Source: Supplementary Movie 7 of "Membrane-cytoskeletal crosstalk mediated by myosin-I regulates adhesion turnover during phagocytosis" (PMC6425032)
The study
The authors use macrophages to test what two membrane- and actin-binding motors, myosin 1e and myosin 1f, do when cells engulf antibody-coated targets. In one assay, "frustrated phagocytosis", a cell spreads on a flat IgG-coated coverslip that it cannot swallow.

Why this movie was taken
It is one of two movies (6 and 7, sharing one caption) in which the Fc receptor, which binds IgG, is filmed together with myosin 1f. The cell is a live RAW264.7 mouse macrophage expressing EGFP-FcγRIIA (green) and mScarlet-myo1f (magenta), with no stated drug treatment. Imaging is by TIRF microscopy, which shows mainly the cell surface next to the coverslip. Three stacked panels show the same field: receptor (top), myo1f (middle), merge (bottom; overlap looks whitish). Actin is not labelled. The printed clock (minutes:seconds) runs from 00:00 to 04:05 over 50 frames, about 5 s apart. Scale bar 10 µm.

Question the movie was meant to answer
How are the Fc receptor and myosin 1f distributed relative to each other at the cell's lower surface, and how do both patterns change over time?

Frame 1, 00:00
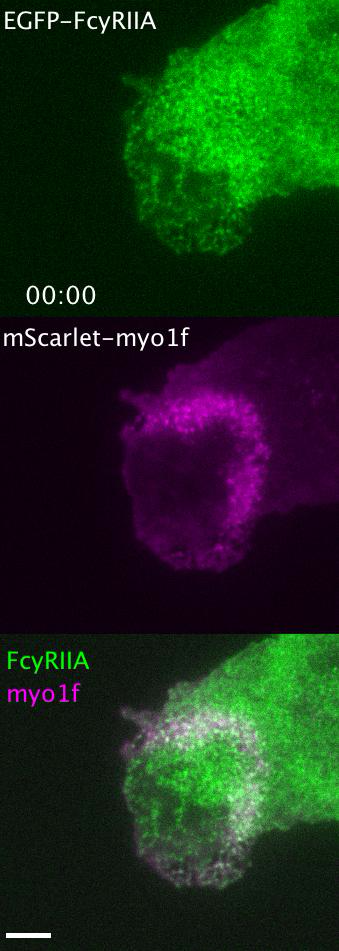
When the macrophage's Fc receptors bind IgG on the coverslip, they cluster. Signalling through FcγRIIA's cytoplasmic ITAM, via Src-family kinases and Syk, is known to drive phosphoinositide production and branched actin assembly, which push the membrane outward as if around a particle. Because glass cannot be swallowed, the phagocytic cup is opened flat against it. Myo1f can bridge this membrane and its actin: its tail binds acidic phospholipids while its motor head binds filaments. The movie asks whether myo1f stays with the receptor or occupies its own zone as the contact develops.

Engagement is already under way. Myo1f is concentrated in a punctate band several micrometres wide along the border of a roughly 30 µm rounded contact. The band is strongest on two adjoining sides, weaker at the lower tip and nearly absent along one free edge, and myo1f is sparse inside it. Receptor behaves differently in the two zones. In the band its puncta match myo1f foci: about 40% of the foci sit on a receptor punctum, against 8% expected by chance. Inside the band, receptor puncta and short chains carry little myo1f, so receptor alone does not predict it. The adjoining membrane, rich in receptor but poor in myo1f, reinforces this; whether it is a neighbour or the same cell is unclear. The band probably marks active actin assembly, though actin is unlabelled.

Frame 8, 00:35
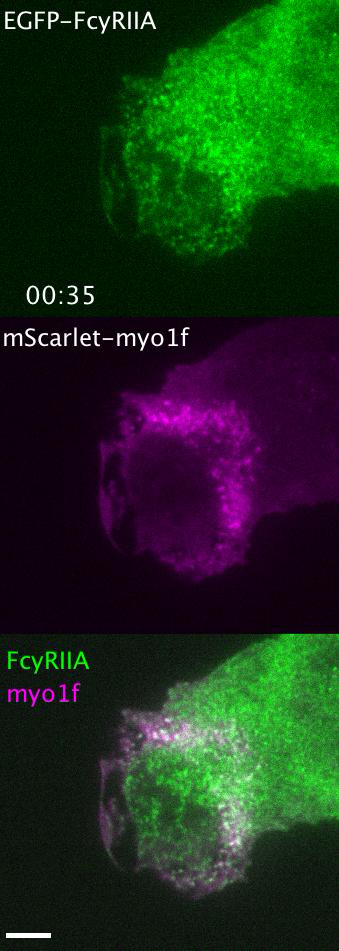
The macrophage extends its contact along the free edge that was nearly devoid of myo1f, and myo1f is present in the new membrane as soon as it appears. Isolated slivers touch down beyond this edge at 00:25, then lengthen and join by 00:35 into a thin arc about 5 µm ahead, enclosing a dark gap. Probably an actin-driven sheet arched over the glass and landed at its tip; TIRF would miss the raised membrane between. Receptor is present in the arc but faint, while myo1f is relatively prominent, so dense receptor clustering is not needed for local myo1f enrichment.

Elsewhere, myo1f strengthens at the lower tip, which advances slightly, while the band facing the adjoining membrane shifts inward by 2–3 µm and thins at its upper corner. Interior receptor puncta persist without acquiring myo1f. Myo1f therefore redistributes with the moving margin, consistent with binding fresh actin and signalling lipids there, though neither is labelled.

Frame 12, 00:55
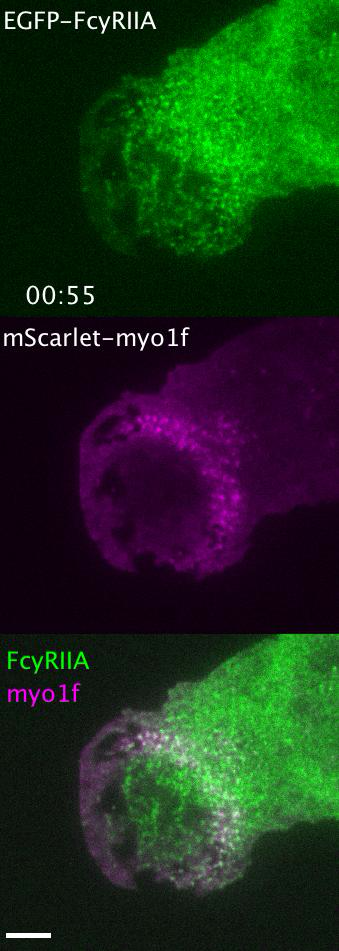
The macrophage's leading sheet settles onto the IgG surface and nearly completes a myo1f-containing rim. By 00:45 the thin arc has extended around to the upper band. The free edge advances 4–5 µm in 20 s, at a fairly steady 0.2 µm/s or so, while the arc broadens and the dark gap behind it shrinks to pockets. Membrane is probably zippering down onto IgG as actin pushes the edge forward, since the contact gains ground both ahead and behind.

In this new contact myo1f is smooth rather than punctate, and receptor remains faint, perhaps because clusters have had little time to form.

On the side facing the adjoining membrane, myo1f's band weakens, shifts inward and breaks into discrete spots, some around dark holes. Receptor signal is reduced in the holes beside the upper band as well, to roughly half its surroundings, so the membrane there is probably raised off the glass, as in the pockets behind the arc. At the upper corner myo1f falls by more than a third while receptor hardly changes, so receptor abundance alone does not hold myo1f there; a short-lived actin or lipid state may also be required.

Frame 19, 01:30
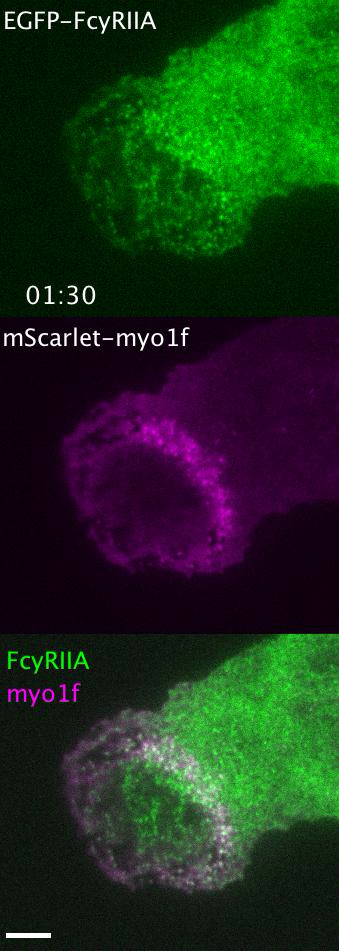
The macrophage consolidates its new contact into a continuous myo1f ring. The upper part of the free edge gains about 3 µm by 01:20 and then nearly stalls, while its lower flank gains little. The pockets behind the rim mostly close, except near the upper band, and the notch beside the lower tip fills by 01:25.

The new rim also matures. Once smooth in myo1f and poor in receptor, it now carries irregular myo1f foci, and receptor puncta appear within it. This supports the earlier idea that receptor clustering takes time, with diffuse myo1f arriving first and probably tracking newly assembled actin.

Facing the adjoining membrane, the scattered outer myo1f spots vanish by about 01:25 and the broken band condenses into a narrower, denser stripe, so its earlier weakening was remodelling rather than disassembly. The stripe lies further in than the old band: its upper part has moved inward by 2–4 µm since 00:55, while its side has barely moved. Within it, about half of the myo1f foci sit on receptor puncta, far above chance. Receptor chains farther inside still have no matching myo1f, so the two coincide in the ring and not in the interior.

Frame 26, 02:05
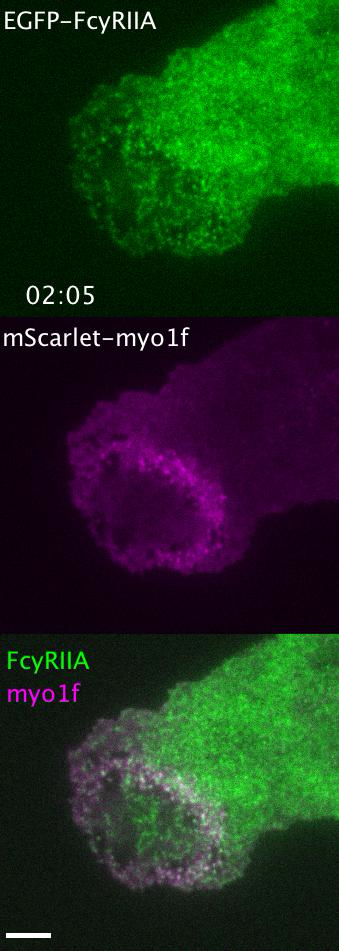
The macrophage has mostly stopped spreading, while the cell-body side of its myo1f ring keeps drawing inward over contact that stays attached. The band advances about 4 µm at its upper part but only about 2 µm at its side. The outer border above it holds, and parts of the free edge slip back by roughly 1 µm.

The movement looks like a travelling zone of assembly. Single myo1f foci and receptor puncta in the band stay where they are for 10–15 s, while the band as a whole slides nearly 2 µm past them in 15 s. New foci must therefore form on the inner side as old ones vanish on the outer side; whole-band contraction would have carried them along. Behind the band myo1f is lost and the receptor puncta lose contrast, but general receptor signal remains. Clustered receptor thus comes and goes with myo1f, whereas receptor as such stays. Actin turnover, as at the narrowing rim of a phagocytic cup, probably underlies this, though actin is unlabelled. Since the vacated membrane is continuous with the adjoining membrane, the two probably belong to one cell.

Along the free edge and lower tip, myo1f foci and receptor puncta sharpen together and largely coincide, around small holes dim for both. Interior receptor chains persist, still without matching myo1f.

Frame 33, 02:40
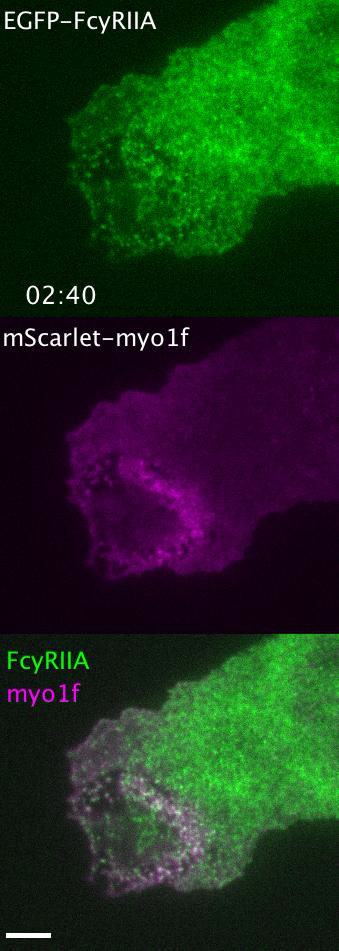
The macrophage keeps moving its myo1f zone inward, but the closure is one-sided: the band facing the rest of the cell sweeps another 5–6 µm toward the free edge, and its side part now keeps pace. The attached border outside it barely moves.

Two receptor patterns now separate clearly. Interior chains hold their place, probably tethered to IgG, as the band approaches and begins to overrun them. Brighter receptor puncta, by contrast, appear in each place as myo1f arrives, coincide with its foci, and fade once it has passed, leaving only diffuse receptor signal. Individual foci again stay put, so both proteins probably assemble afresh along the front instead of being dragged. Membrane pressed closer to the glass under the band could add to the receptor brightening.

The free side does not close in the same way. Its margin stays within about 1 µm, with only a thin myo1f line in its middle part, so the ring becomes a crescent. From about 02:20 a small, ragged myo1f-containing protrusion pushes out at the lower corner, which makes the margin above it look concave and shows that local extension continues. At the upper corner, myo1f breaks into foci around widening holes that are also dim for receptor, so membrane there is probably lifting between spots that hold both proteins.

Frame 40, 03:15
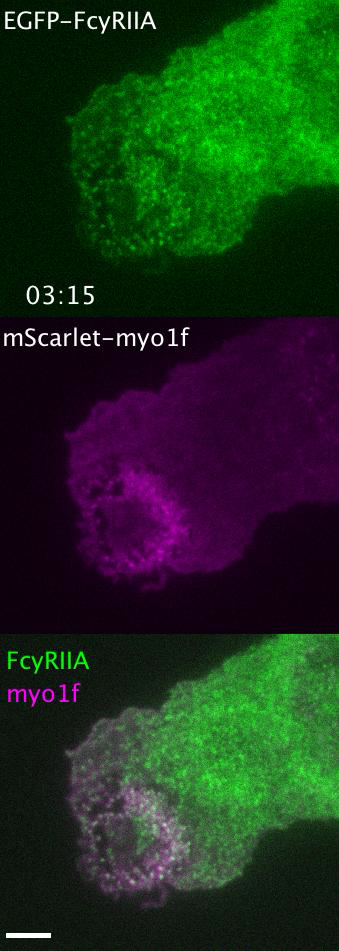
The macrophage's myo1f zone is closing from both sides again, so the crescent becomes a ring. On the side facing the cell body, the band moves inward about 4 µm at its side, fairly steadily, and about 2 µm at its upper part, which pauses from 02:45 to 03:00. On the free side, the thin myo1f line broadens inward into a patchy, punctate band, although the margin itself hardly moves above the lower corner. The myo1f-poor centre shrinks to roughly half its size. Broadening without matching edge retraction suggests that new actin is assembling inside the margin, rather than the band being carried back with it, though actin is unlabelled.

Receptor clusters build up in the same zone. Puncta along the lower margin brighten, and many coincide with myo1f foci, while puncta fade in the membrane the band has left. The remaining interior chains lie against the inner face of the advancing band, still poor in myo1f. The holes at the upper corner are dim for receptor as well as myo1f, so lifted membrane explains them better than podosome cores, which would press the membrane down.

The ragged lower protrusion retracts, but around 03:10 a thin, curled process containing myo1f and faint receptor appears nearby, so the edge still extends locally.

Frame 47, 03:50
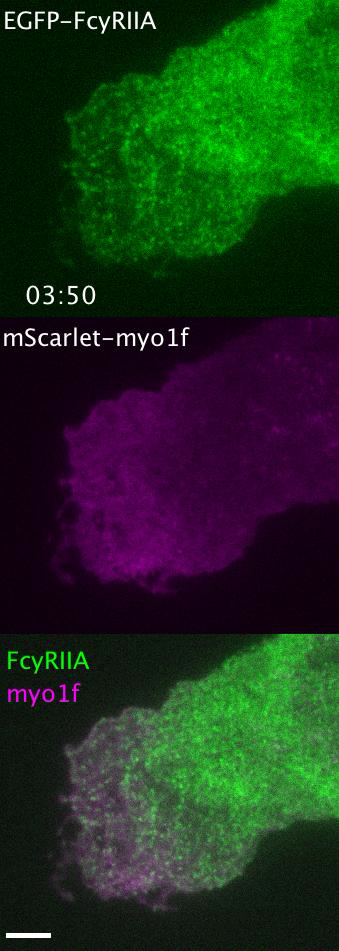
The macrophage's myo1f ring closes on itself and then dissolves. Both sides converge until, by 03:25, myo1f invades the formerly poor centre. By 03:30 it forms an irregular central patch about 10 µm across, which loses its foci by 03:40 and fades into broad, diffuse myo1f. Actin and signalling lipids probably turn over once the fronts meet, as in the clearing of a sealed phagocytic cup, but here nothing has been enclosed and neither is labelled.

Contact persists where the ring was, so myo1f loss is not wholesale detachment. The receptor pattern splits. The bright puncta that coincided with myo1f foci in the ring, including those along the lower margin and free edge, lose much of their contrast as the ring collapses, at about the same time as the foci. Interior chains that the band overran can still be recognised, and diffuse receptor remains. Ring-associated clusters are therefore about as short-lived as the myo1f foci, while chains and overall receptor outlast them.

The lower free edge still sends out ragged, curled processes containing myo1f and only faint receptor, from about 03:20 onward, so closure does not end marginal activity.

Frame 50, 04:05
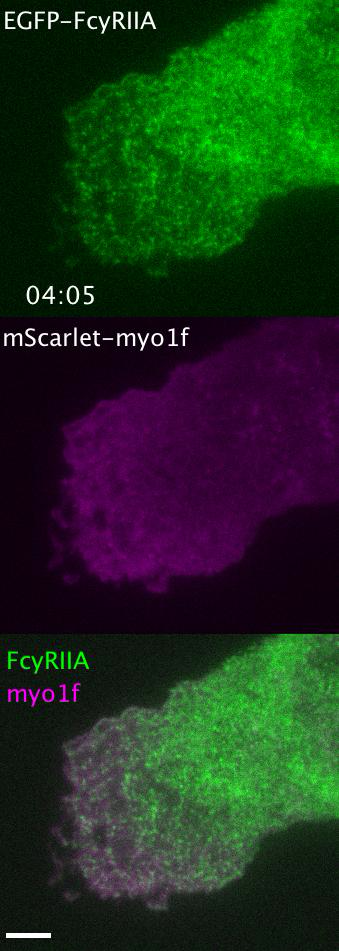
The macrophage settles into a quiet state after its myo1f ring has closed, with no new ring or wave forming. The last concentrated myo1f, along the lower margin, holds until about 04:00 and is weaker by 04:05. What remains is diffuse and only about 1.4 times higher in the former ring area than in the cell body, as expected if the local actin and lipids that recruited it have turned over. Myo1f spots in the cell body change from frame to frame and may be vesicles.

Receptor hardly changes in these last seconds: diffuse signal, weak puncta and the interior chains stay in place, the chains probably still tethered to IgG. Their persistence without myo1f shows that receptor accumulation is not enough to keep it there. Over the whole movie, receptor shows two behaviours: chains that last, and puncta that sharpen and fade with myo1f foci inside the moving zone.

The outer contact largely holds, although a small gap opens just inside the free edge by 04:00–04:05, probably where membrane lifts from the glass. The ragged, myo1f-containing processes persist there without net advance.

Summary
Fc receptors that bind IgG are known to signal through Src-family kinases and Syk, driving actin assembly and phosphoinositide changes. Myo1f can link actin to membrane. Here the macrophage opens a phagocytic cup flat against the glass. At 00:00 myo1f forms a partial, punctate band around a contact already containing receptor puncta. From 00:25 the cell lands new membrane beyond its free edge. This carries smooth myo1f and little receptor, and nearly completes the rim by about 00:55. By 01:30 the rim has myo1f foci and receptor puncta, and spreading nearly stops. Meanwhile the cell-body side of the band has already begun moving inward; it continues at about 0.1 µm/s or slightly faster, mainly alone until 02:40, then with the free side. The ring fills its centre by 03:30, loses its foci by 03:40 and fades to diffuse myo1f by 04:05, while the contact stays attached. Receptor puncta in the ring sharpen as myo1f arrives and fade as it leaves; interior receptor chains persist. Individual foci stay in place while the band moves, which favours a travelling zone of assembly over contraction. In other RAW264.7 cells on IgG, actin rings travel as waves (PMC12111861); actin and lipids were not labelled here.

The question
The movie answers the distribution question clearly for this cell, and the answer depends on scale. At the scale of the cell, receptor covers the whole contact and the cell body, whereas myo1f concentrates in a ring (00:00, 00:55). At the scale of puncta, the two coincide: throughout the ring's life about 40–55% of myo1f foci sit on a receptor punctum, against 5–9% by chance, and receptor puncta lose contrast once the ring has passed (02:05–03:40). Interior chains carry little myo1f and outlast it (04:05), so receptor accumulation alone does not predict myo1f. The movie answers only partly how the two are related. It shows one cell and total rather than IgG-bound receptor; membrane pressed closer to the glass could brighten both labels; and nothing shows what recruits myo1f or whether it is needed. A different cell in the companion movie has the same matched puncta, but its ring spreads outward.

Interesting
The ring closes and dissolves with no target enclosed (02:05–03:40). Closure may be a self-propagating programme that needs no sealed cup. I am confident of the motion and of the stationary foci, less of the cause. Imaging F-actin and phosphoinositide sensors with myo1f, then inhibiting PI3K, Arp2/3 or myosin II acutely, would test what drives it.

New membrane carries smooth myo1f before clear receptor puncta (00:35–01:30), and matched foci form later. Myo1f may arrive with protrusive actin and then gather where receptor clusters on IgG. I am fairly confident of the order, although weak early attachment could dim receptor in TIRF. Tracking single receptors with a membrane marker, on IgG and on non-opsonised glass, would test it.

Foci holding both proteins surround dark holes, especially at the upper corner (02:40–03:15). Because receptor is dim in the holes too, they are probably membrane lifted between adhesive spots; phagocytic podosomes, whose tips are known to carry myo1f (PMC13142426), would then be the foci, not the holes. F-actin and vinculin labels, with a membrane dye or interference reflection, would test this.

